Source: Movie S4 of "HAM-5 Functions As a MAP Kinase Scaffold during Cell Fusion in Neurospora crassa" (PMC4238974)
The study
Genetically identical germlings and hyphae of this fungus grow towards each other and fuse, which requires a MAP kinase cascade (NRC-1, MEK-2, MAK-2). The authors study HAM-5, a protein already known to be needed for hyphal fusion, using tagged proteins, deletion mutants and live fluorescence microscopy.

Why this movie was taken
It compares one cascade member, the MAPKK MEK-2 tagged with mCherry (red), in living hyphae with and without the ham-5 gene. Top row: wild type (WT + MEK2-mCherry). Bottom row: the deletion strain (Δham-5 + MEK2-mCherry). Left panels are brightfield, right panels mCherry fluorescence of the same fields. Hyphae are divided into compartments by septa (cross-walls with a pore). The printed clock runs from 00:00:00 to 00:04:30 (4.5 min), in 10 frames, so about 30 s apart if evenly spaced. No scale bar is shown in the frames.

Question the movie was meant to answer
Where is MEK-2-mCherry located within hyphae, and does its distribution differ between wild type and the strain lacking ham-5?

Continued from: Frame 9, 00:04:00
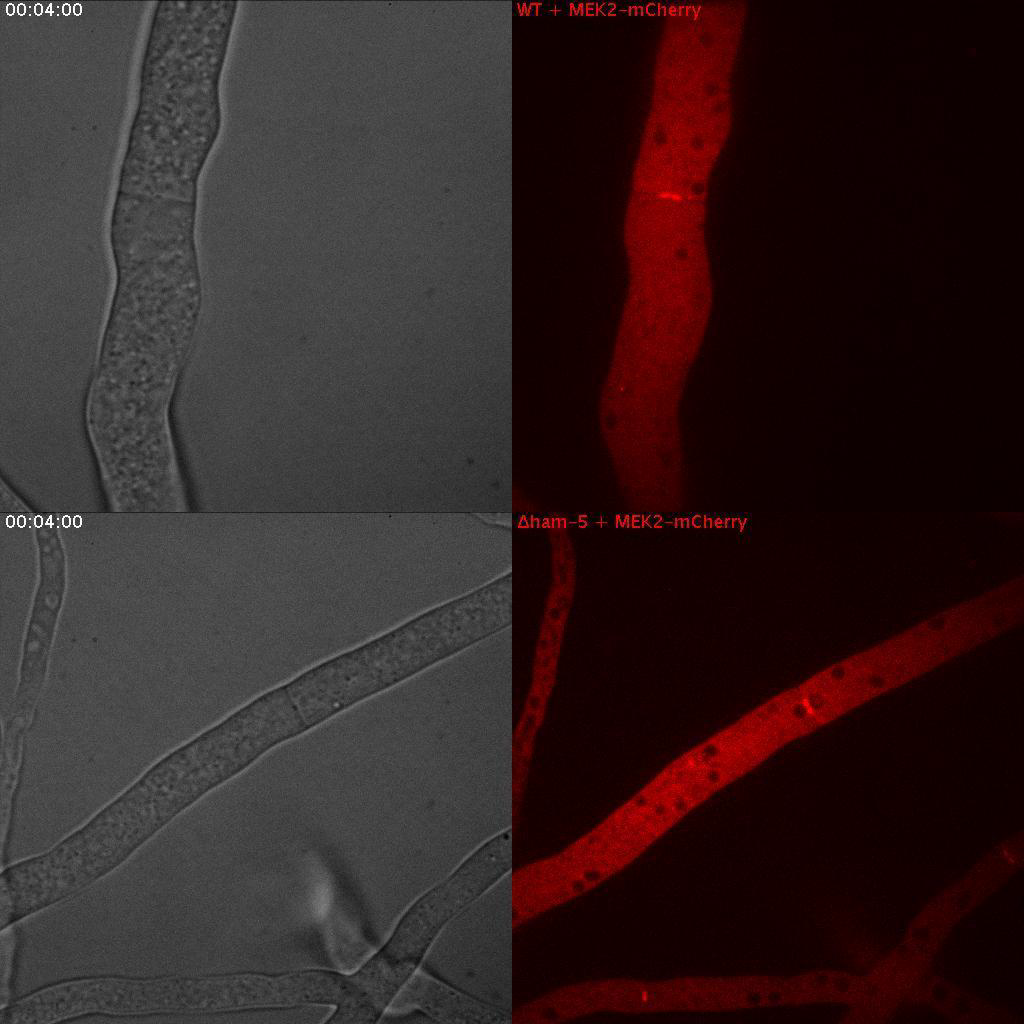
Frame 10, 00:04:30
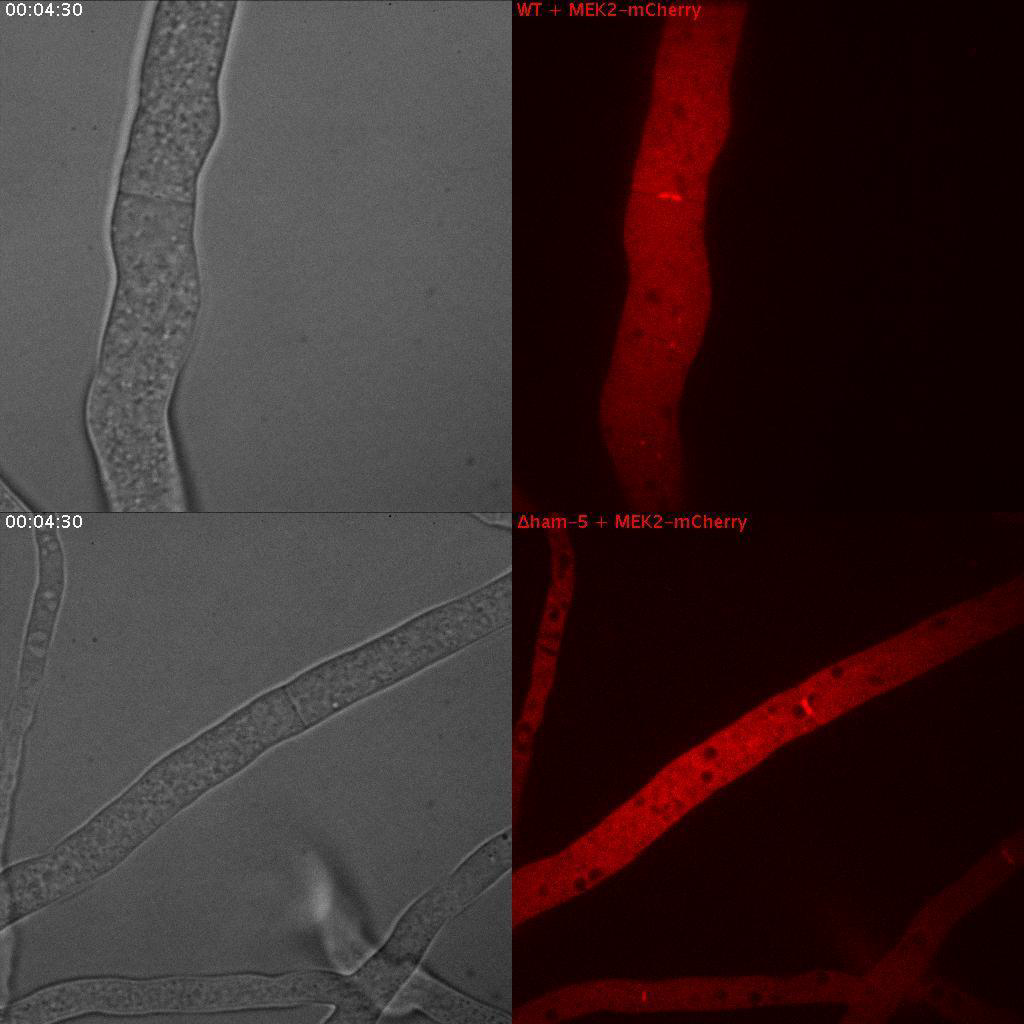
MEK-2 ends the movie where it began, spread through the cytoplasm and concentrated at the septum in both strains. In the wild type, the zone beside the cross-wall is still poorer in granules than cytoplasm farther along, although individual granules have changed, and the excluded body beside the septum has left or gone out of focus. The MEK-2 bar did not move with them. The cytoplasmic MEK-2 signal on the two sides of this septum is now closer, differing by about 6% compared with 12 to 20% during the first 2.5 min. Exchange through the pore could level it, but a focus change could too. The bar again looks faintly two-lobed at the same compression-block boundary, so an arrangement around the pore is still unresolved. The few weak cytoplasmic points are in new places, consistent with transient assemblies or noise.

In Δham-5, the main bar, the one in the thinner hypha and the fainter streak in the side branch all persist, and the bodies flanking the main septum have barely moved. Over 4.5 min, HAM-5 is thus not required for MEK-2's septal localization. Subtler effects on its amount or exchange, on kinase activity, or at fusion sites remain untested here.

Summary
MEK-2, the middle kinase of the fusion cascade, exists here as a cytoplasmic pool and a pool concentrated at septa. From 00:00:00 to 00:04:30, MEK-2-mCherry filled the cytoplasm of both strains, apart from round excluded bodies (unmarked, possibly nuclei or vacuoles). It also held a short bar on the middle of the wild-type septum and of the main Δham-5 septum, covering a quarter to a third of the hyphal width in each. From the first frame, a thinner Δham-5 hypha had a similar bar and a side branch a fainter streak. Meanwhile organelles rearranged. In the wild type, excluded bodies were almost completely reshuffled every 30 s, and a zone beside the septum was granule-poor until 01:30, filled around 02:00 and was granule-poor again at 04:00, without the bar moving. Septal MEK-2 is therefore probably attached to a stable structure, perhaps around the pore, though molecules could still exchange. Brief wild-type points, faintly present from 00:00:00, did not form a lasting pattern, and weaker specks occurred in Δham-5. No fusion was visible, and signal location does not report kinase activity.

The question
MEK-2-mCherry is in the cytoplasm and enriched at the central part of septa, and this basic distribution is the same with and without ham-5. The movie answers the localization question clearly for these hyphae: every frame, from 00:00:00 to 00:04:30, has the bar in both strains. HAM-5 is therefore not required to keep MEK-2 at septa. In other work, HAM-5 was needed for NRC-1 and MAK-2 to be recovered in one complex, and cascade members were found at septa (PMC4239118). Septal MEK-2 alone thus does not show an assembled cascade. Whether the distribution differs in degree is only partly answered. One main hypha per strain, with different brightness and perhaps focus, does not allow a comparison of amounts, and exchange was not measured. The movie does not test MEK-2 recruitment at fusion tips, where HAM-5 could still matter.

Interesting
First, cytoplasmic MEK-2 was 12 to 20% stronger on one side of the wild-type septum than on the granule-poor side for the first 2.5 min, with the change at the cross-wall, and this difference shrank to about 6% by 04:30. A restricted pore could maintain such a difference and slow exchange could level it. Confidence is low, because focus, hyphal thickness or passing organelles could also produce it. Bleaching one compartment, with free mCherry as a control, would test exchange.

Second, septal MEK-2 occupies only the middle of the cross-wall. It may surround the pore or lie on both faces. I am fairly confident of the central enrichment, but the faint two-lobed look at 02:30 and 04:30 coincides with a compression-block boundary and should not be relied on. Super-resolution z-stacks with a pore marker would resolve the arrangement, and FRAP would show its turnover.

Third, bodies flanking the main Δham-5 septum stayed close, and others along that hypha moved little between frames, while those in the wild type reshuffled from the start. This could mean tethering, slow local flow or, less likely, an effect of HAM-5. The difference between these two hyphae is clear, but confidence in a strain difference is low. Nuclear and vacuolar markers, faster imaging, many hyphae and a ham-5-complemented strain would test it.

